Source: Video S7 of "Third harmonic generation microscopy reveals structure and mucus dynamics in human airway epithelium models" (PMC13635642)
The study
The authors use third harmonic generation (THG) microscopy at 1,300 nm, a label-free method, to image human bronchial epithelium grown at an air-liquid interface and the mucus layer on top of it.

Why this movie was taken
It compares two laser sources on the same epithelial region, scanned one after the other. Left: 1 MHz optical parametric amplifier, 2.1 mW average power. Right: 80 MHz optical parametric oscillator, 36.0 mW, the power chosen to give THG contrast sufficient for a qualitative comparison. Grey level is emitted signal, mainly THG, which arises at optical interfaces and heterogeneities; no stain is mentioned for this movie. Top panels: maximum intensity projections seen from above. Bottom panels: orthogonal (side) views, with epithelium at the bottom, mucus above it and air on top. z step 3 µm. The printed clock runs from 0.00 to 21.15 min; 39 frames, so roughly 33 s apart. Scale bars are drawn, but their length is not given in the available text.

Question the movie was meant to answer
How do the epithelium and the mucus layer look over about 21 min of repeated scanning with each laser, and do the two sources differ?

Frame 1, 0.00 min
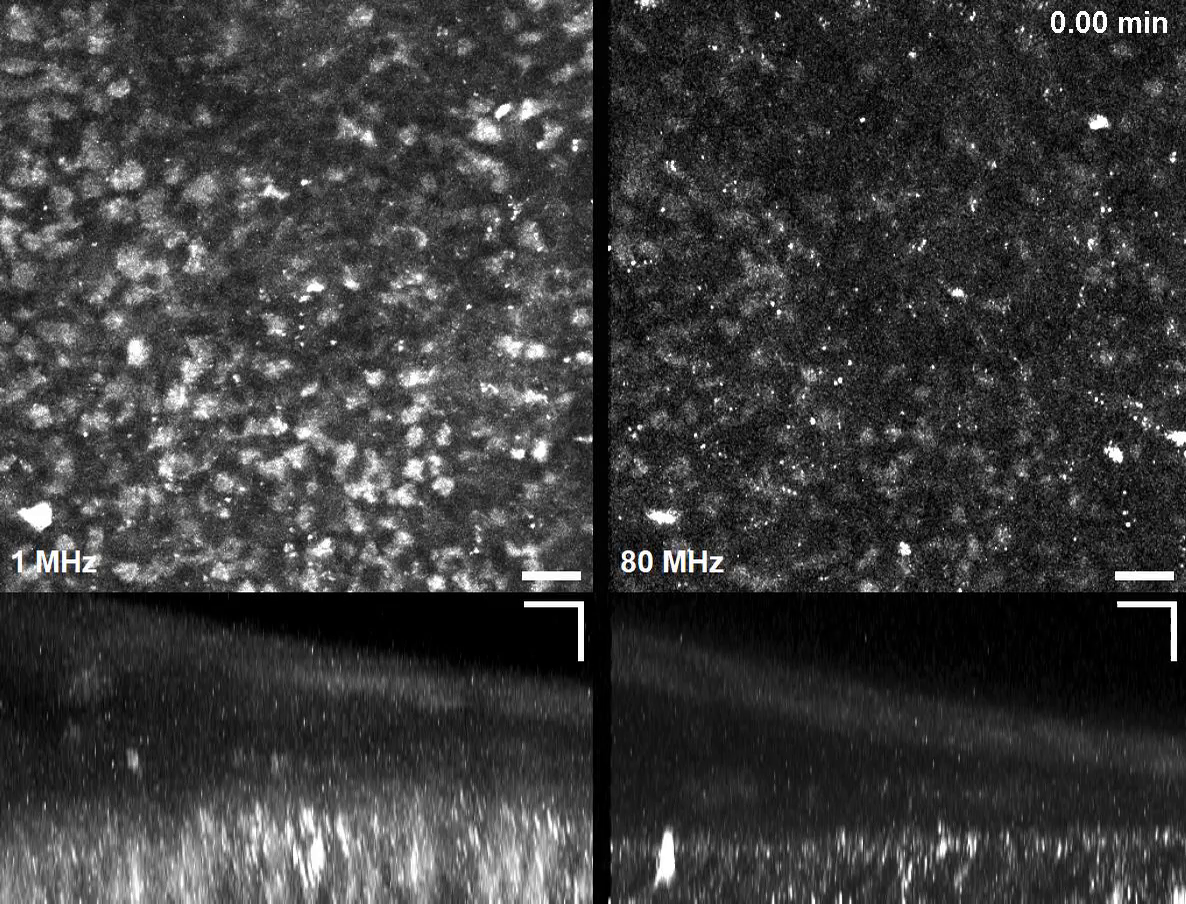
The cultured bronchial epithelium lies beneath a deep, continuous mucus blanket, with no obvious gap or detached cell sheet at the start of either series. In such air-liquid cultures, basal cells typically maintain a layer of ciliated and secretory cells. Secretory cells release mucins that swell into a gel, ion and water transport hydrates it, and cilia beating several times per second move it. Frames 33 s apart can show net mucus displacement or thinning, but not the beat itself.

The epithelium gives strong, patchy THG from cell-sized clusters and small puncta, probably granules, lipid bodies or other dense inclusions; cell types cannot be assigned without a stain. The mucus is weaker and wedge-shaped, with a brighter band beneath the air surface that suggests a denser or more structured upper layer. The 1 MHz view also shows a few clumps within the gel, perhaps debris or condensed mucin. The dimmer 80 MHz epithelium probably reflects weaker THG excitation rather than sicker cells. The two side views seem to pass through different parts of the tissue, so their starting depths cannot be compared directly.

The test is whether scanning disturbs this system. Water absorbs at 1,300 nm, so 36 mW could warm the gel and promote evaporation, whereas 2.1 mW deposits less heat but carries about 2.1 nJ per pulse against 0.45 nJ. In mouse cortex at 1,300 nm, bulk heating limits exposure above about 2 MHz and optical breakdown below about 1 MHz (PMC6329792).

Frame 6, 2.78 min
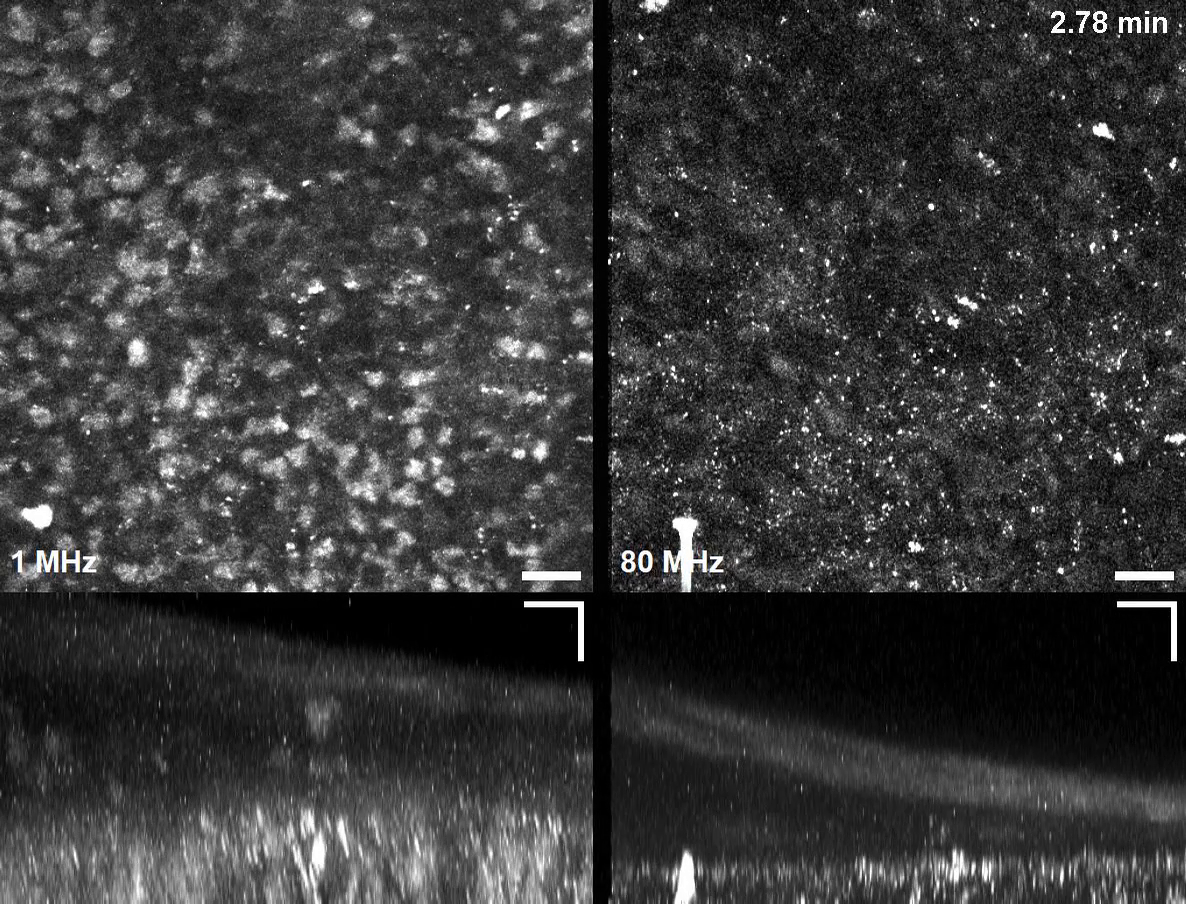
The mucus is moving under 1 MHz scanning, and thinning with little or no transport under 80 MHz scanning. In the 1 MHz series, a clump high in the gel is carried toward the thinner end by about three quarters of a scale-bar length per step, while clumps nearer the cells creep by about a tenth and more enter behind them. This suggests strong shear. Cilia could drive the flow, but faster movement above also fits flow along the sloping liquid surface. The cells stay put; their THG dims by about a tenth, possibly from focus or laser drift.

In the 80 MHz series, the air surface sinks steadily. The epithelium's upper edge sinks about half as far, so only the rest of the drop is real thinning; the shared part is tissue movement or focus drift. The upper band becomes brighter, probably as water loss concentrates mucin. Laser heating is a candidate, though ordinary drying could contribute. Faint features in the gel shift little more than the tissue beneath them, so mucus is not visibly being carried over these cells. Puncta multiply and cell-sized patches fade, perhaps from cell stress or condensed material, although thinner mucus could also sharpen the focus. The straight streak from one bright body is probably a signal artefact.

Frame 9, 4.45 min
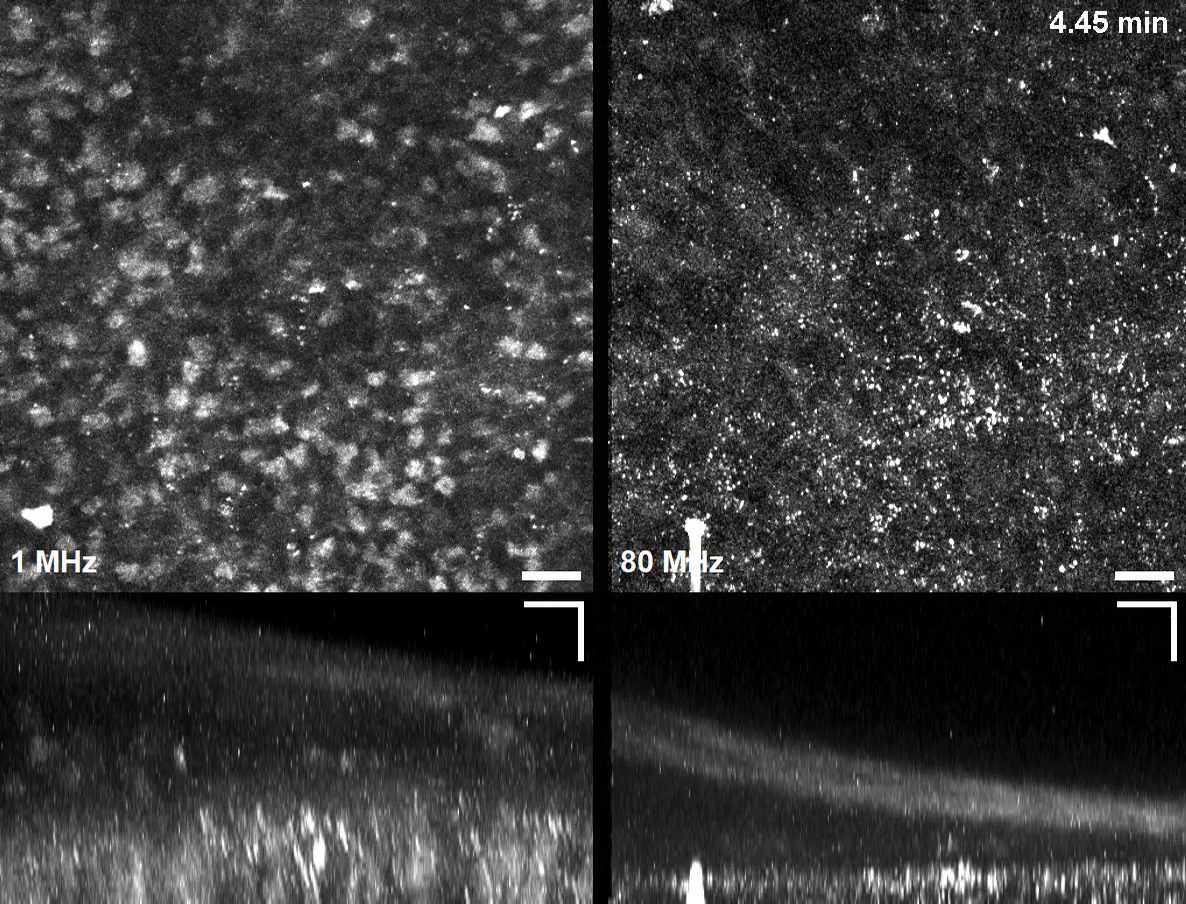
Under 1 MHz scanning, the mucus keeps flowing over a stationary epithelium without thinning. The high clump advances nearly one scale-bar length per step toward the thinner end, becoming faint and diffuse, while clumps nearer the cells move about a seventh of that length per step, slightly faster than before. Shear explains part of this, but another clump at about the same height near the thick end also moves slowly, so the fast one may lie in a separate lane or strand. Whether cilia or the sloping liquid drives the flow remains open.

Under 80 MHz scanning, the air surface falls up to twice as far as the epithelium's upper edge, so the mucus is still truly losing depth. The upper band brightens further, consistent with continuing concentration, and the gel still shows no transport past the cells. Puncta build up in the epithelial layer, and many keep their places as neighbours appear, so they are persistent structures rather than noise. Drying or heat stress could produce vacuoles or condensed material, though sharper focus through thinner mucus may reveal existing granules. Bodies on the thick side shift toward the thin side while those opposite barely move. This graded shift suggests that the tissue sheet is contracting rather than simply drifting.

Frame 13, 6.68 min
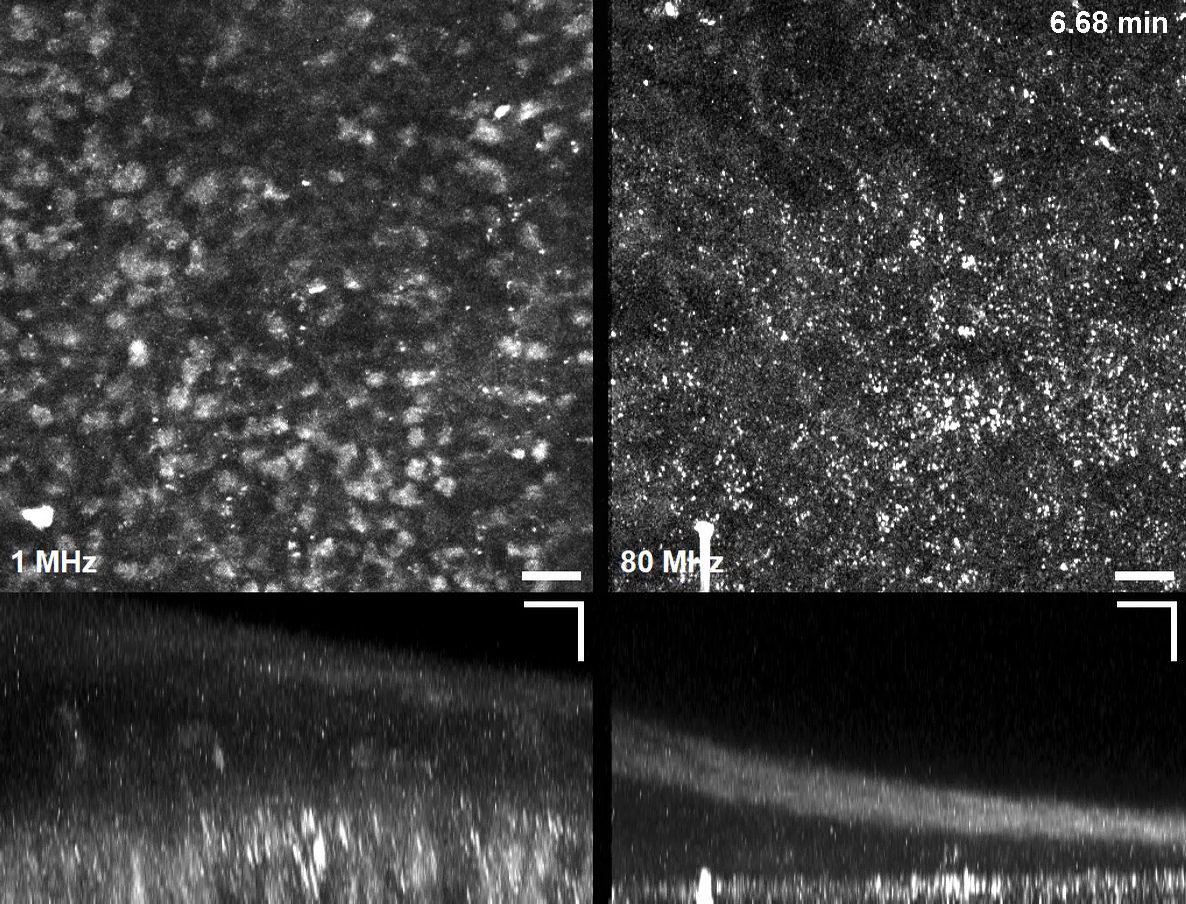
Under 1 MHz scanning, the lower and middle gel move together and are gradually speeding up. Two well-separated clumps advance by about 0.7 of a scale-bar length toward the thinner end over this interval, more slowly than the high clump moved earlier. Their kept spacing suggests that entangled mucin carries them as one coherent raft. The air surface hardly changes and the cells hold their places, so the gel keeps its depth; the driver remains unresolved.

Under 80 MHz scanning, net thinning continues along the whole blanket, which loses roughly a tenth of its remaining depth at both the middle and the thin end. The air surface sinks between one and a half and two times as far as the epithelium. With no gel visibly streaming past the cells, water loss fits better than outflow along the section. Puncta keep accumulating in existing clusters, probably reflecting condensed material or vacuoles. They rise in number although less epithelium now lies inside the imaged volume, so sinking alone does not explain them. Bodies on the thick side keep shifting inward more than those opposite, strengthening the case for tissue deformation over simple drift.

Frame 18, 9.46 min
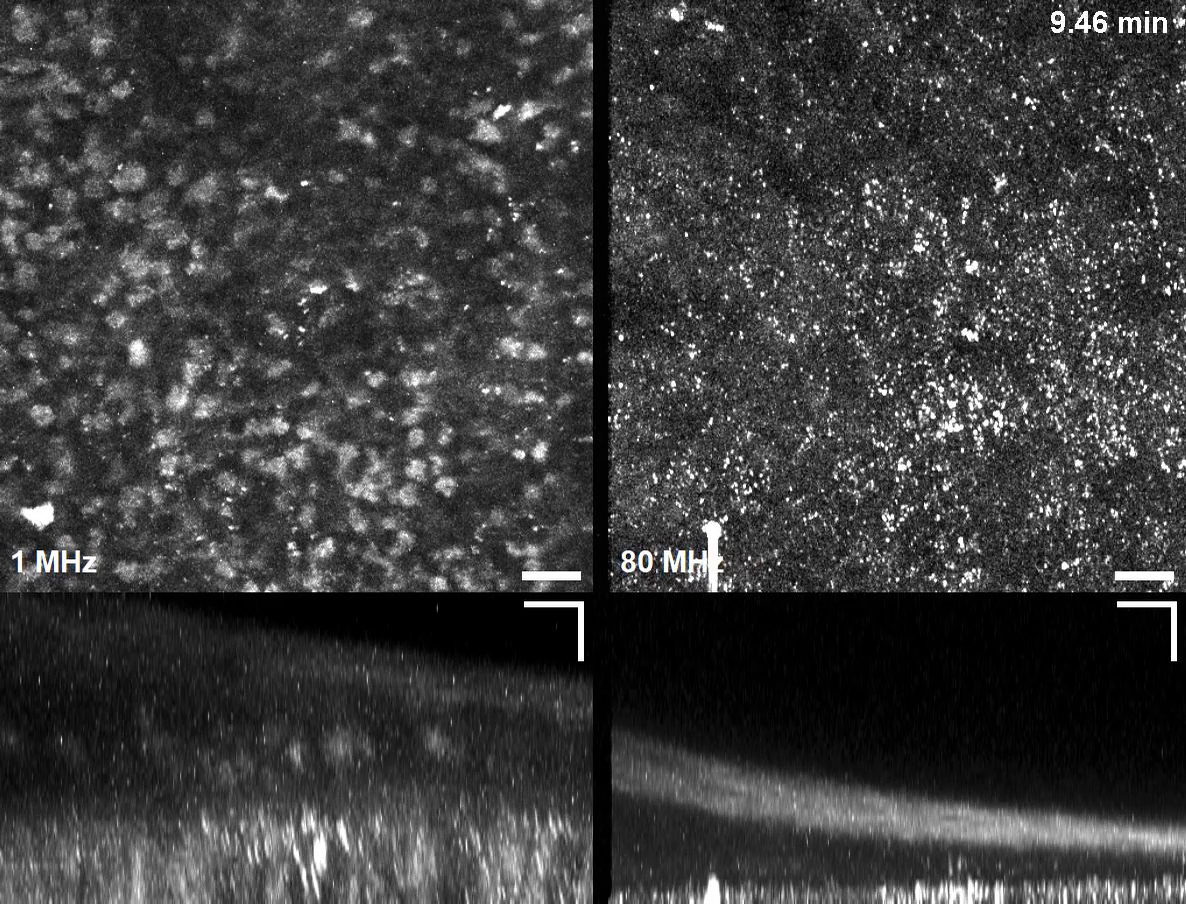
Under 1 MHz scanning, the mucus is still flowing as a coherent gel over an intact, stationary epithelium. Clumps in the lower half of the gel move steadily toward the thinner end, each by about 1.3 scale-bar lengths, and largely keep their spacing, supporting an entangled mucin raft. They travel faster than over the previous interval while the surface slope barely changes, which sits awkwardly with steady flow driven by slope alone. Uneven ciliary drive or shifting mucus load could contribute, but neither is shown. More clumps now populate this layer, and its depth is maintained.

Under 80 MHz scanning, the blanket is still thinning gradually along its length, losing a little under a tenth of its remaining depth at both the middle and the thin end. The air surface sinks about one and a half to two times as far as the epithelium there. The gel shows no transport past the cells, so water loss fits better than outflow along the section. Puncta mostly persist in their clusters without a clear further increase, so their earlier build-up may be levelling off. Bodies on the thick side again shift inward more than those opposite, consistent with continued tissue contraction.

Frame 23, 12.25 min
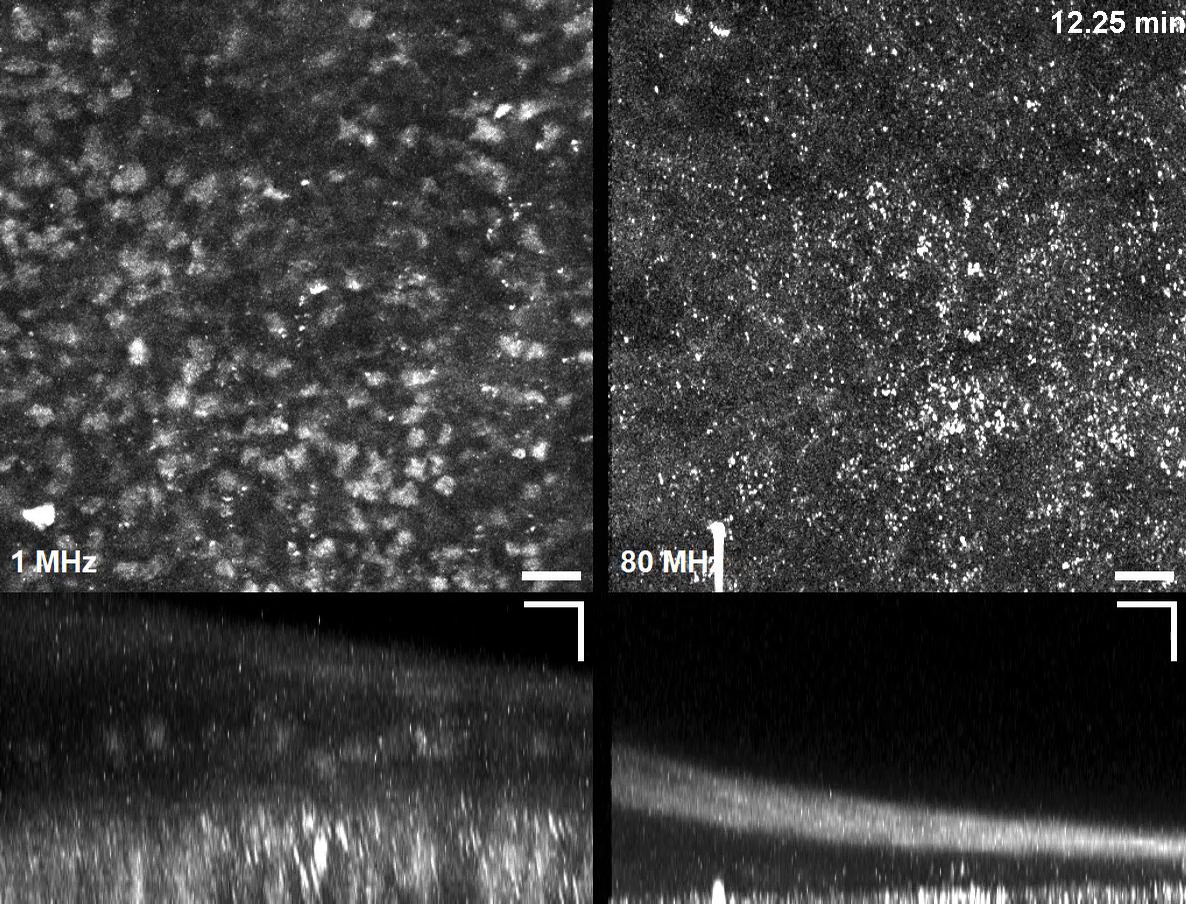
Under 1 MHz scanning, the mucus gel is sliding faster over stationary cells without losing depth. Clumps in its lower half move toward the thinner end by nearly two scale-bar lengths, compared with about half a length over the first 2.8 min, and new clumps follow from the thick side. The upper band's texture now moves at a similar speed, so most of the gel travels as one body. The air surface rises slightly, so gel or water arrives at least as fast as it leaves. Flow has sped up while the slope of the surface has not steepened, which favours changing ciliary drive or gel properties over runoff.

Under 80 MHz scanning, the mucus thins slowly and steadily. The air surface falls somewhat farther than the epithelium, fitting continued water loss, and the gel still does not stream past the cells. Scattered puncta become sparser on the thick side while the dense clusters persist, so the build-up is no longer continuing. Because the sinking epithelium now occupies a thinner strip of the imaged volume, this probably reflects lost sampling rather than recovery. Bodies on the thick side creep inward more than those opposite, but more slowly than before.

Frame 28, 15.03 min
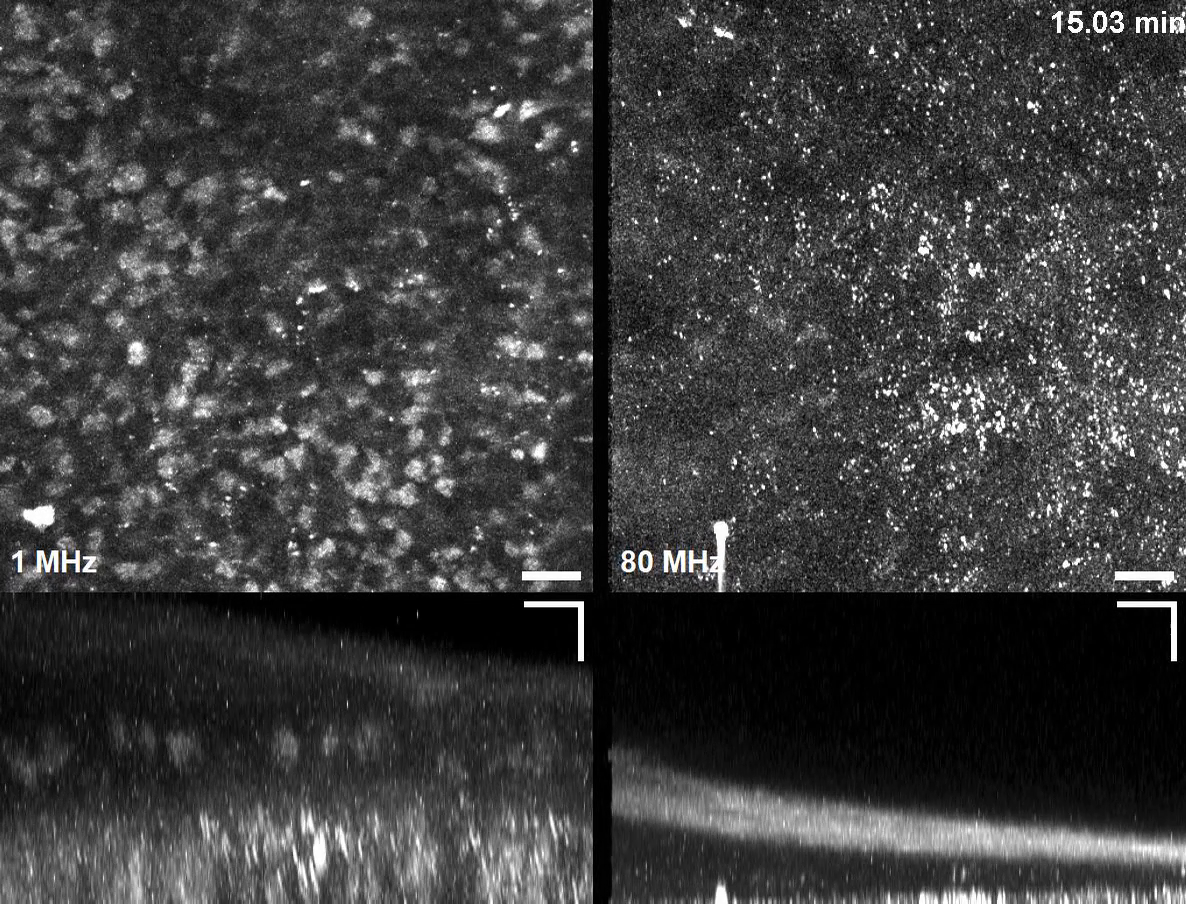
Under 1 MHz scanning, the gel streams over stationary, intact cells at its fastest so far. Clumps in the lower layer advance toward the thinner end by about 2.3 scale-bar lengths, nearly half a length per step and roughly five times the starting pace, keeping their spacing while fresh ones arrive from the thick side. Texture in the upper band moves at about the same speed. A denser patch in that band does seem to stay near the thin end, but moving streaks feed into it and a bright patch has occupied this place since the start, so it is not a reliable marker of stationary gel. The blanket therefore moves largely as one raft, with little shear above the lower gel. The air surface rises a little, so transport is not draining it.

Under 80 MHz scanning, thinning is slow. The air surface drops slightly more than the epithelium and the pale gel shrinks a little, fitting continued water loss, and no transport past the cells is visible. Puncta fade further on the thick side while the dense clusters persist, again more likely sinking out of the sampled volume than recovery.

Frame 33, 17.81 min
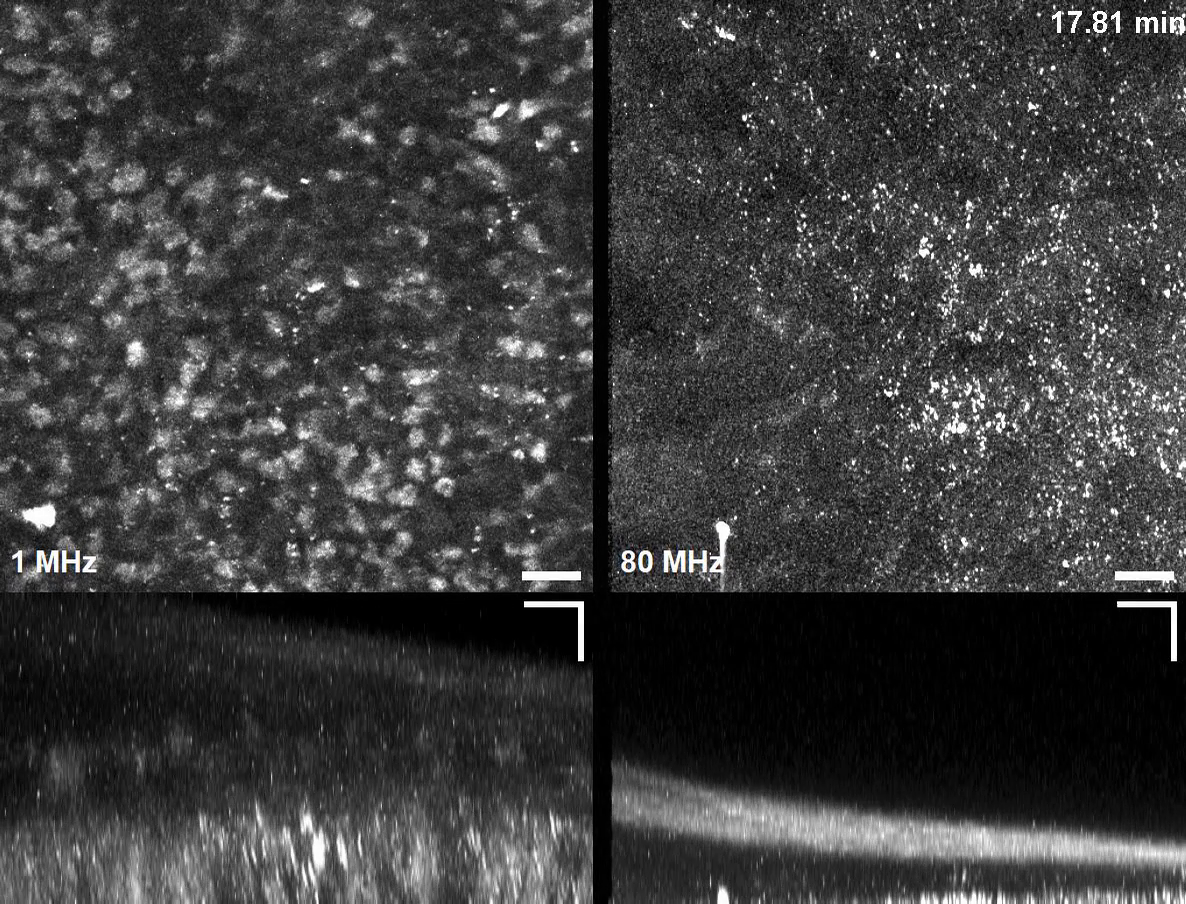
Under 1 MHz scanning, mucus keeps moving toward the thinner end over stationary cells, slightly slower than before. Clumps advance by about 1.9 scale-bar lengths and can still be followed from step to step, although fewer and fainter ones remain at the end. Dispersal, movement out of the sampled section or more uniform gel behind them could explain this; the pace shows that flow has not stopped. The upper band's texture moves at a similar speed, so the gel still travels mainly as one body. The denser patch in that band fades into a smoother band. The air surface again rises slightly, so the gel deepens a little, perhaps because more mucus arrives than leaves or because it swells.

Under 80 MHz scanning, the air surface still sinks slightly more than the epithelium on the thick side and hardly moves at the thin end, fitting slow water loss, with no gel visibly carried past the cells. Puncta keep thinning out as the cells leave the sampled volume, and faint streaks now show on the thick side, probably mucus strands no longer masked by epithelial signal.

